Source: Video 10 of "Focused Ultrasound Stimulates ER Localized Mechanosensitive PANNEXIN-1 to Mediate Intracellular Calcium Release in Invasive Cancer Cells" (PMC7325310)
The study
The authors apply focused ultrasound (FUS) to cultured human cells, image intracellular calcium, and test whether the membrane channel PANNEXIN1 (PANX1) has a role in any calcium signalling.

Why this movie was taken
It belongs to a set of three of HEK 293T cells (used as a non-invasive line) transfected with dsRED (control), a truncated PANX1 (residues 1-89) fused to mRFP, or full-length wild-type PANX1 without a fluorescent tag; this one should be wild-type PANX1. Cells are loaded with Fluo-4 AM, a calcium dye (shown in grey, brighter when calcium rises). Single panel, widefield epifluorescence, 4x objective, 1 frame per s for about 240 s. A 46-MHz transducer delivers FUS from 50 to 200 s; its focus is about 70 µm wide. No scale bar or clock.

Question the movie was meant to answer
Does calcium fluorescence in these cells change before, during or after the ultrasound, and if so when and where?

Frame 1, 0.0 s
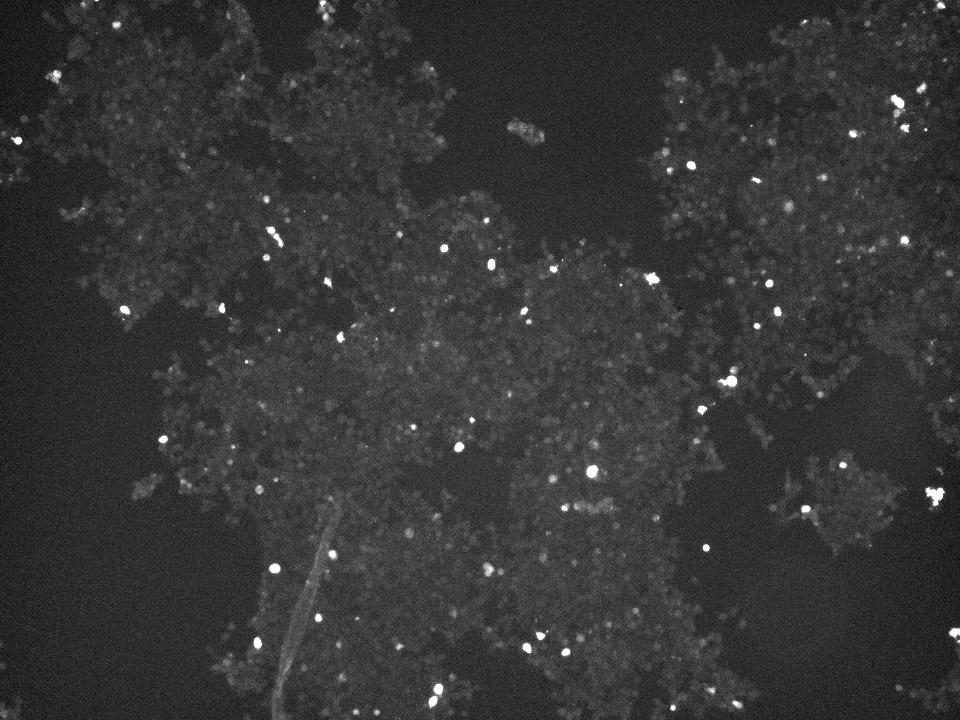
These HEK 293T cells are at rest, holding cytosolic calcium low before any ultrasound arrives. Nearly all of them, packed in flat, irregular islands with bare substrate between, give only dim Fluo-4 fluorescence. In resting cells generally, plasma-membrane and ER pumps keep free calcium near 100 nM, against millimolar levels outside and a loaded ER store, so opening channels in either membrane can raise it within seconds.

The scattered, very bright, compact cells and clumps are probably rounded, dying or damaged cells with lost calcium control or heavy dye loading. One frame cannot separate these from a transient calcium rise, but they are spread across the islands without a focal pattern.

The cells were probably transfected with untagged wild-type PANX1, so expressing cells cannot be picked out here. PANX1 forms large-pore channels that, in other cells, open under mechanical stress and release ATP; ATP can then drive ER calcium release through P2Y receptors in the same cell and its neighbours. The experiment asks whether ultrasound from 50 s engages such a route. A direct response should begin near the roughly 70 µm focus, whereas spread well beyond it would suggest cell-to-cell signalling.

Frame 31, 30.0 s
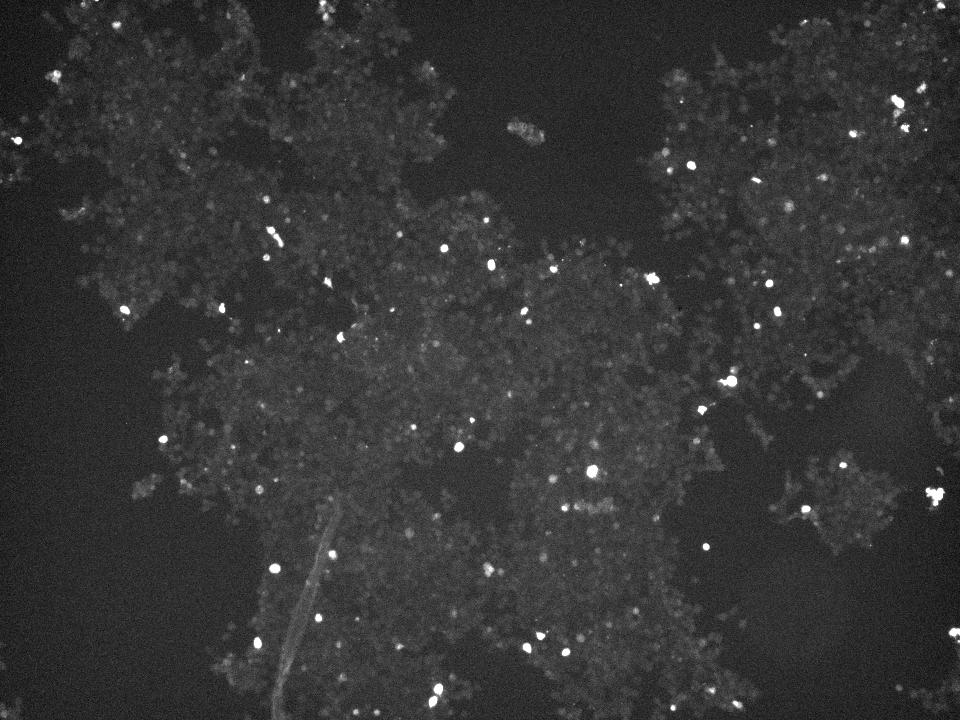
The HEK 293T cells stay at resting calcium through the first 30 s, with no ultrasound yet applied. Fluo-4 fluorescence holds its dim level across the islands, and no cell or group of cells visibly flashes, nor does any wave cross between neighbours; brief or faint single-cell events could still be missed at this magnification.

The scattered bright, compact cells also keep their intensity and position. A store-release spike usually decays within tens of seconds, so steady brightness makes a passing transient less likely and fits dying or heavily dye-loaded cells better, though a sustained calcium elevation remains possible.

If wild-type PANX1 is expressed here, its presence alone is not driving visible calcium activity. That fits other work in which the channel's C-terminal tail keeps it largely closed at rest, but this movie cannot show the channel's state. The quiet baseline makes any rise after 50 s easier to attribute to the stimulus.

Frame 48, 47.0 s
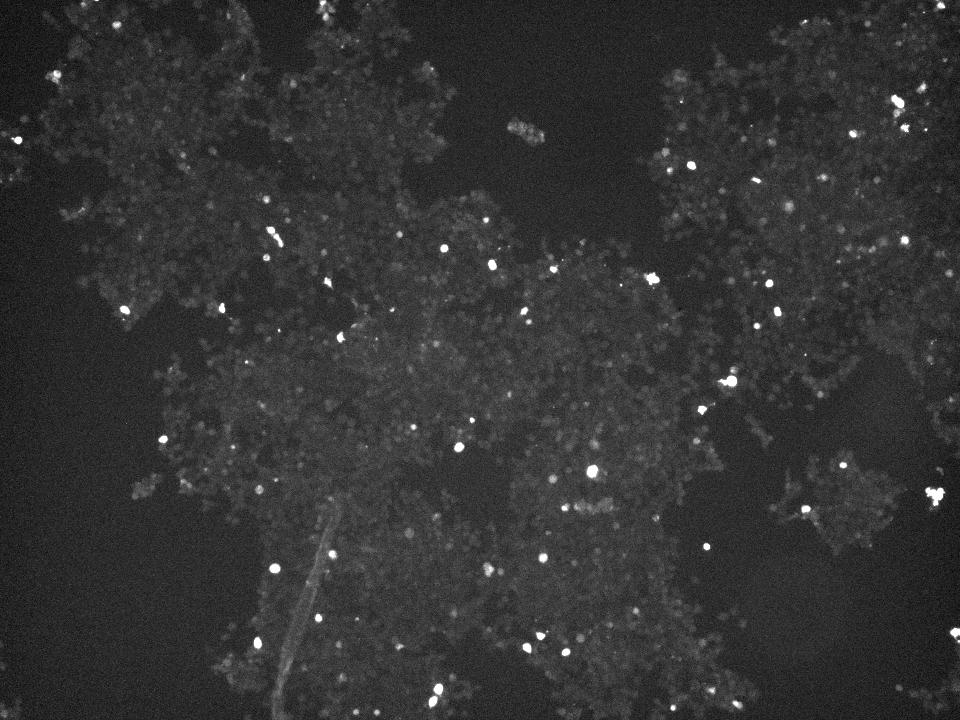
One HEK 293T cell in the lower central island raises its cytosolic calcium on its own, before any ultrasound. It was already slightly brighter than its neighbours; its Fluo-4 signal starts climbing at about 34-36 s, rises fastest from 37 to 41 s and is still creeping up at 47 s. A rise within seconds in a cell that stays in place points to calcium entering the cytosol, since dye loading would be slower. The source could be ER release or entry through the plasma membrane, including early membrane damage. The slow continued climb so far does not distinguish these.

The adjacent cells stay dim, so this cell has not visibly recruited them through ATP or gap junctions. A second cell in the upper part of the central island makes a much weaker, slower rise that peaks near 35 s and has fallen again by 47 s. The rest of the culture largely holds its resting level.

The baseline is therefore quiet but not silent: after 50 s, an isolated flash alone would be weak evidence for an ultrasound response, while clustered or spreading activity would be stronger. Nothing here links this cell to PANX1, as expression is invisible.

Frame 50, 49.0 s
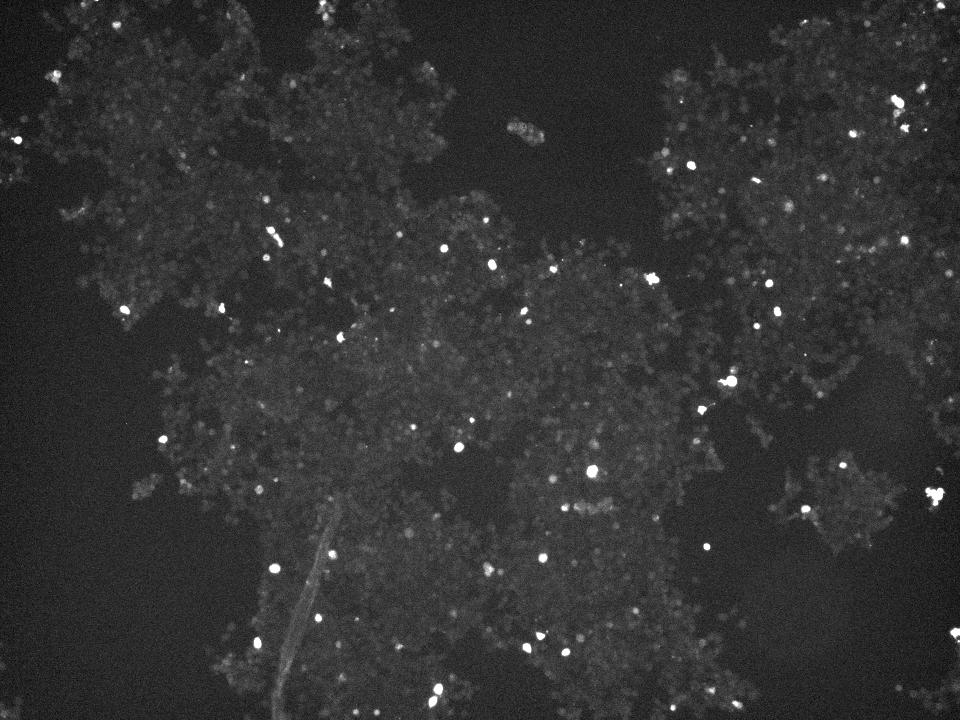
The HEK 293T cells hold resting calcium through these last two seconds before the ultrasound. Fluo-4 stays dim across the islands, with no new cell rising above frame-to-frame flicker and no spread between neighbours.

The cell that began raising its calcium near 35 s is still edging upward, and the cells around it remain at rest. About eight seconds at a high level does not rule out store release, which can plateau when calcium entry follows. If the signal stays high for much longer, failed calcium clearance or a leaking membrane becomes more likely. The quiet neighbours suggest that any ATP it releases is too little to trigger a visible response in them, or that they respond poorly to it; the movie cannot tell which.

This is effectively the final baseline: low calcium in most cells, persistently bright scattered cells, and one strong spontaneous riser. A response to the stimulus should appear as several cells rising together, or in sequence from the focus, after 50 s.

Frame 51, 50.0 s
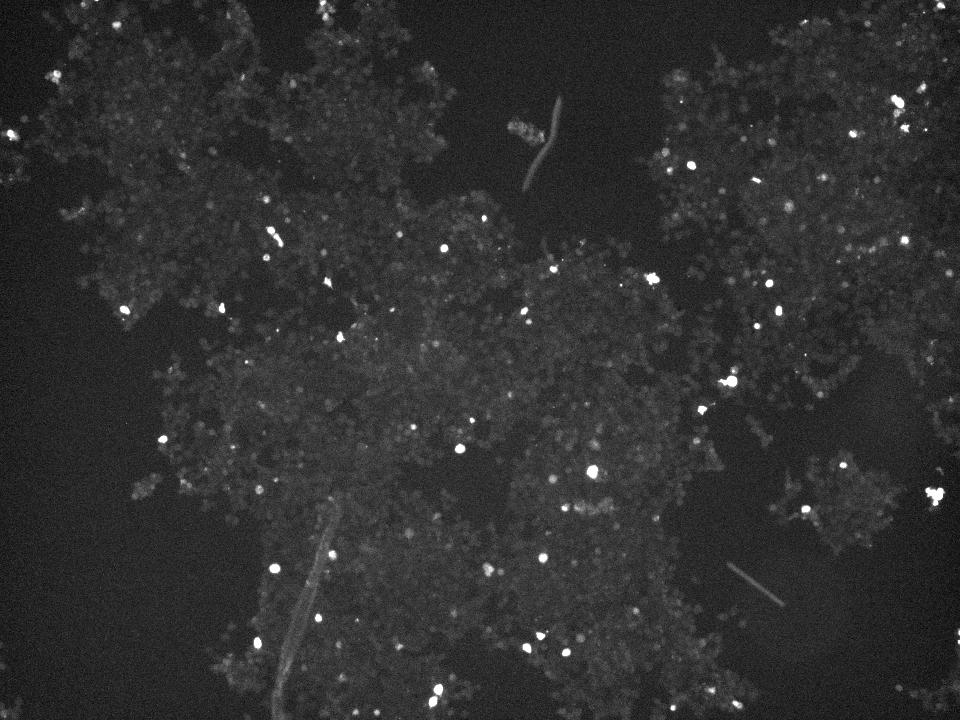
The ultrasound appears to have reached the culture, as a mechanical push before any visible calcium response. Two bright, compact cells leave their resting places, one at the upper edge of the central island and one on bare substrate beside the main sheet. Aligned streaks beyond those places, about ten cell diameters long, probably trace their paths within one exposure. Their loss is therefore displacement, not falling calcium.

Both paths lead outward, and traced backward they cross in the middle of the central island, which is probably where the beam is focused. A bright cell at one edge of the field and a bright clump at the opposite edge also jump outward. Acoustic streaming, the fluid flow driven by absorbed ultrasound, is a likely cause, although a passing disturbance of the medium could do the same.

At least some bright bodies were therefore loose or weakly attached, supporting the idea of rounded or dying cells. The attached HEK 293T cells stay in place with dim Fluo-4, with no cluster or wave. One second may be too short for ATP signalling and ER release, so PANX1 involvement remains untested.

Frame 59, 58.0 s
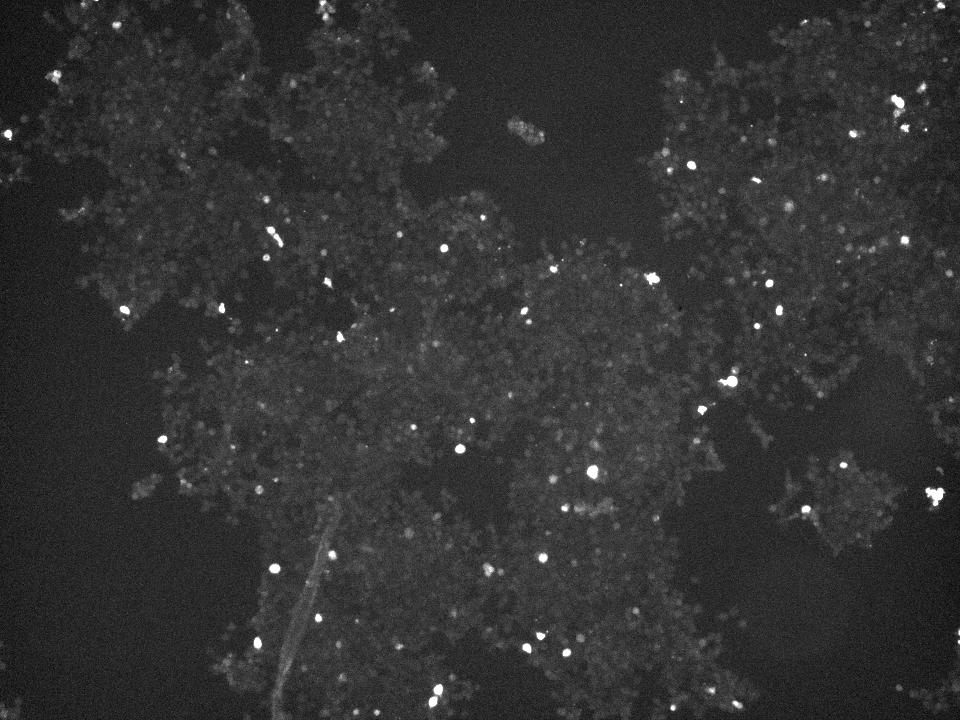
The HEK 293T cells still show no clear calcium response eight seconds into the ultrasound. Fluo-4 stays near its resting level across the islands, and no group of neighbours brightens together or in sequence. The diffuse glow rises slightly over the central island by 57-58 s, but it rises more over the bare bay beside it, so it comes from haze in the medium and not from calcium in the cells.

The two dislodged cells keep travelling outward, leaving fresh streaks farther along the same lines at 51 s, and are gone by 53 s. This supports the earlier reading of displacement by flow, probably acoustic streaming, rather than calcium loss. The attached cells hold their places, so their adhesion withstands that flow.

The spontaneous riser peaked only at about 52 s and remains bright, more than 20 s after it began, favouring sustained entry or failed clearance over a brief store release. Mechanical force alone has therefore not triggered an immediate visible calcium rise. A slower route, such as ATP building up outside cells and then driving ER release, remains possible, but nothing here shows PANX1 opening.

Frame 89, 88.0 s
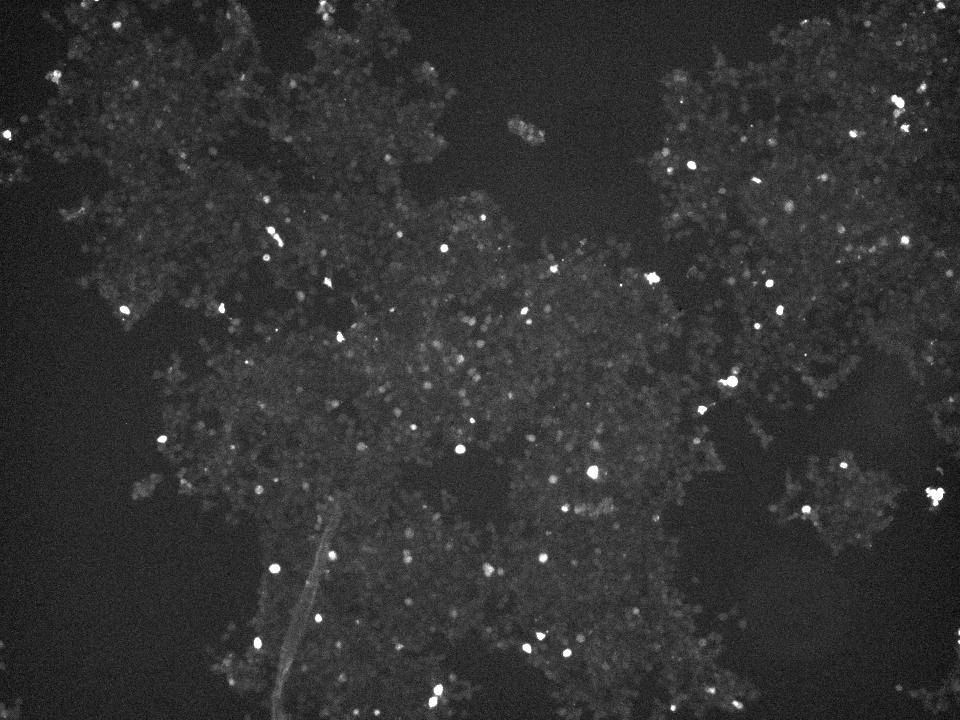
The HEK 293T cells now respond: scattered cells in the middle of the central island raise cytosolic calcium, starting about 17 s into the ultrasound. The first cells begin to climb at about 67-68 s and are plainly bright by 73-75 s, and more join through 78 and 83 s. By 88 s the responders form a loose cluster roughly 15-20 cells wide, with others farther out in the island and beyond it. Each early responder stays bright for about 13-22 s, and the first are already falling while others join.

The first responders lie within a few cell diameters of the point from which the dislodged cells were driven outward, so the response starts at the probable ultrasound focus. This favours an ultrasound response over chance firing like the earlier lone riser. The delay and cell-by-cell recruitment fit a slowly accumulating signal, perhaps ATP released through PANX1 and driving ER calcium release through P2Y receptors. In invasive cancer cells given similar ultrasound, calcium waves also began 5-25 s after onset (PMC5545605). Slow mechanosensitive entry or mild heating could also contribute. Dim cells lie between responders, so this is no smooth wave; uneven PANX1 expression or receptor sensitivity could explain that, but neither is visible. At ordinary HEK cell size the cluster is some 200-300 µm wide, beyond the 70 µm focus, hinting at cell-to-cell signalling.

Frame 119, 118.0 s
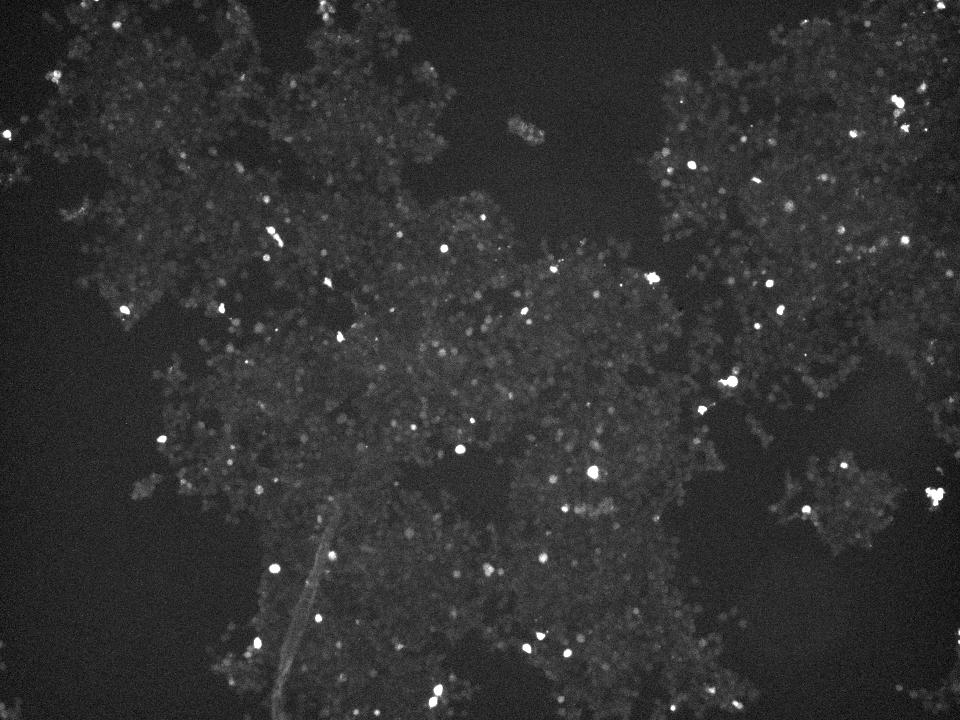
The HEK 293T cells pass calcium activity outward while the ultrasound is still on, as the first responders recover. Most early responders in the middle of the central island are near resting Fluo-4 levels by 102-107 s, but other cells there and around them keep joining. About 30 cells are bright at 88 s, just over 40 from 93 s and about 50 at 113 s, the largest number so far. By 113-118 s most active cells lie outside the original cluster, elsewhere in the island and in the neighbouring sheets. Recovery in place argues against lasting membrane rupture in these cells and suggests that pumps return calcium to the ER or export it.

The spread is ragged. New responders lie on average about twice as far from the centre at 96-111 s as at 66-81 s, roughly 18 against 9 cell diameters, yet quiet cells remain between them and no continuous front forms. This looser spread over tens of seconds is slower than the 50-100 µm/s waves seen in invasive cancer cells under ultrasound (PMC5545605).

Cells so far from a 70 µm focus are unlikely to be pushed directly, so a diffusing messenger such as ATP is a reasonable guess; flow in the medium could carry it. Recovery at the centre under continued stimulation points to adaptation, perhaps P2Y desensitization, partial store depletion or channel closure, which these frames cannot tell apart.

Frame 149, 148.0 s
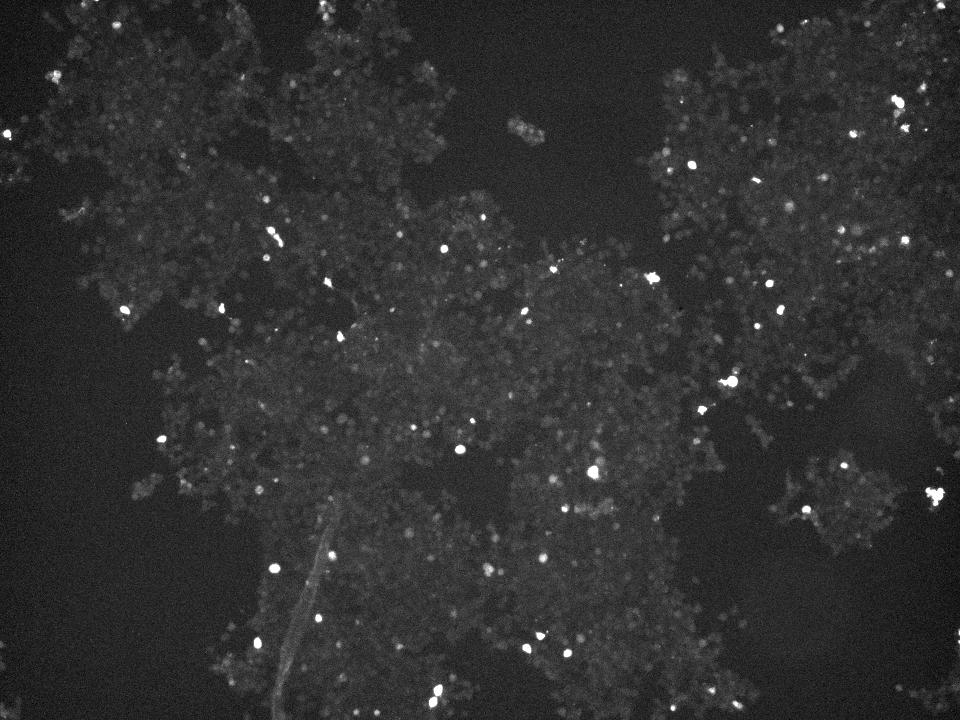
The HEK 293T cells in the middle of the central island bring cytosolic calcium nearly all the way down, although the ultrasound should still be on, while cells farther out stay active. The small group active at 118 s dims by 123-128 s, and from about 133 s most of the innermost cluster sits near resting Fluo-4 levels. Around it and in the neighbouring sheets, separate cells still flash and recover; those bright at one time fall from nearly 50 at 118 s to just under 30 at 148 s, far above the pre-ultrasound level. One of them, at the upper edge of the neighbouring sheet, brightens from about 130 s and peaks near 140 s.

The response at the probable focus therefore lasted roughly a minute, while its outer part outlives it. In the innermost cells calcium pumps are probably outpacing release or entry. Receptor desensitization, store depletion or loss of extracellular ATP could each keep them quiet; continued firing farther out fits a messenger that has moved outward or cells that were reached later. Sustained heating as a simple driver becomes less likely, unless the cells adapt to it. The persistently bright cells stay bright, so dye bleaching is a poor explanation for the decline. PANX1's role remains unresolved.

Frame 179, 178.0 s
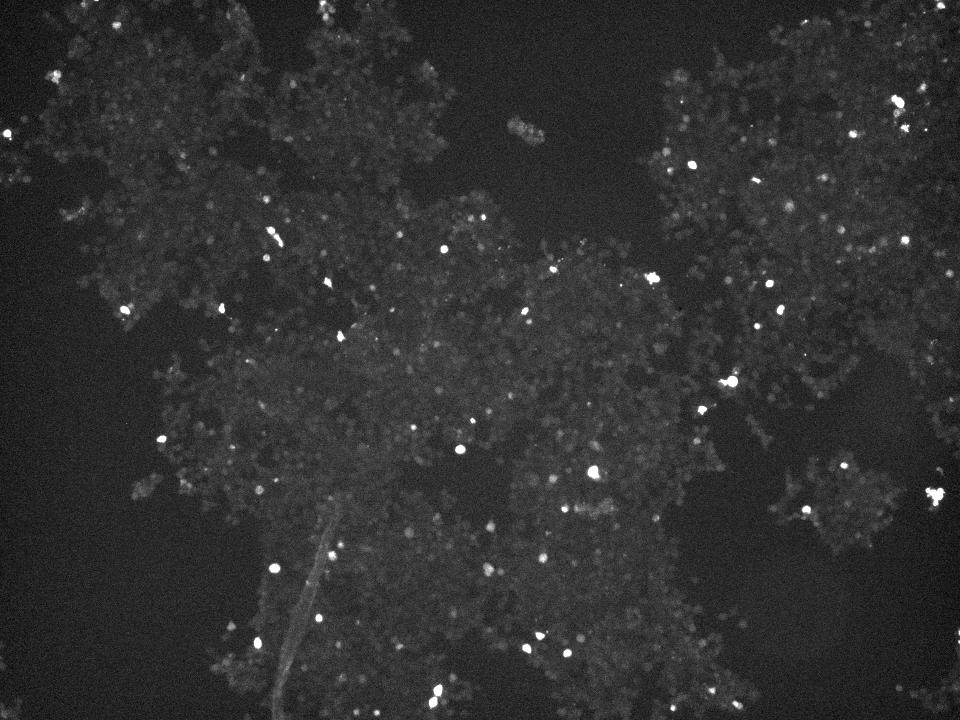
The HEK 293T cells in the former cluster stay mostly near resting calcium for another 30 s, although the ultrasound should still be on. Fluo-4 there shows no second collective rise; only a few of its cells make separate, brief rises.

Activity elsewhere keeps waning but is still well above the pre-ultrasound level: about 28 cells are bright at 148 s and just under 20 at 178 s, most of them far from the centre, and six to nine cells start a new rise every 10 s. In the lower central island, one cell brightens by about 168 s and remains bright at 178 s. A small cell beside the long fibre-like structure lights up at about 160-163 s, and another at the nearby island edge peaks at about the same time. Their neighbours stay dim, so none visibly recruits others. The isolated cell at the upper edge of the neighbouring sheet has faded, showing a reversible calcium rise rather than death.

The focal response thus looks like one episode, with a long scattered tail. Lasting desensitization or slow ER refilling could hold most central cells refractory, or the initiating signal, possibly ATP, may have run down near the focus while traces of it still reach cells farther out. Closed PANX1 channels would fit too, but cannot be seen here.

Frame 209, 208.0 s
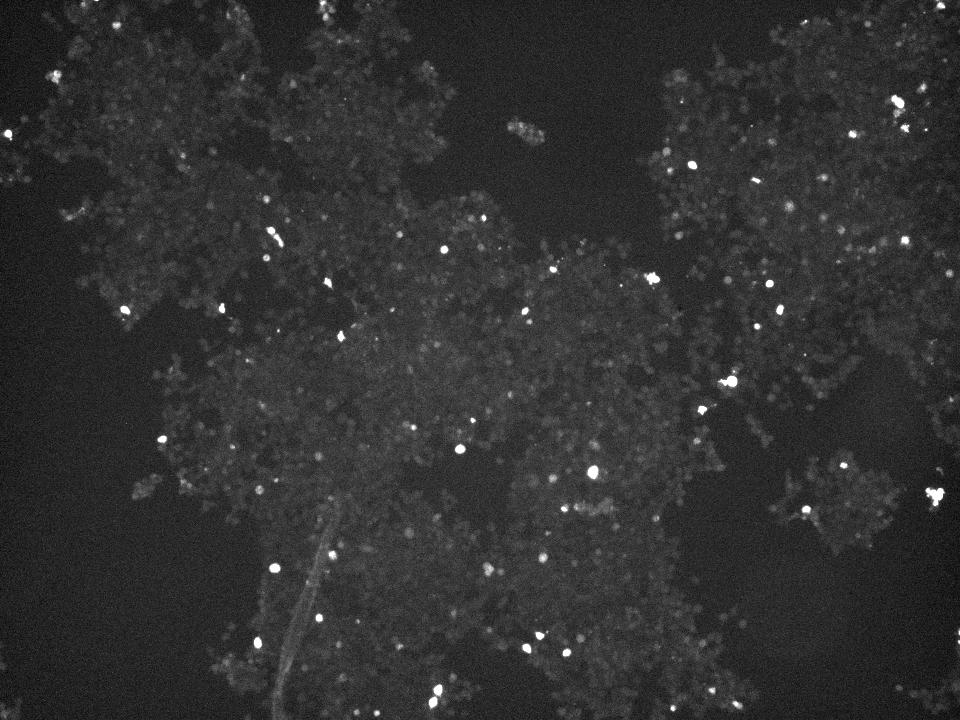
The HEK 293T cells make no visible collective calcium response when the ultrasound should end at 200 s. Fluo-4 in the former cluster stays near rest from 178 to 208 s, with neither a rebound nor a further drop. Because these cells had already recovered during stimulation, switching it off probably removed little remaining calcium drive there. Eight seconds is too short to exclude a delayed response, given that the first took about 17 s.

Scattered single-cell rises become rarer, from just under 20 bright cells at 178 s to about a dozen at 208 s, without a sharp step at 200 s. The lower-island cell that was bright at 178 s fades by about 195 s, and the small cell beside the fibre falls to less than half its peak. On the right side of the central island, another cell brightens around 183-188 s, then declines to near rest by 208 s. A cell in the left part of the island climbs from about 198 s and is bright at 208 s. Their neighbours stay dim.

These cells can therefore still raise and clear calcium, which argues against culture-wide store exhaustion. Local refractoriness or loss of an ATP signal remains possible; PANX1's contribution is still unseen.

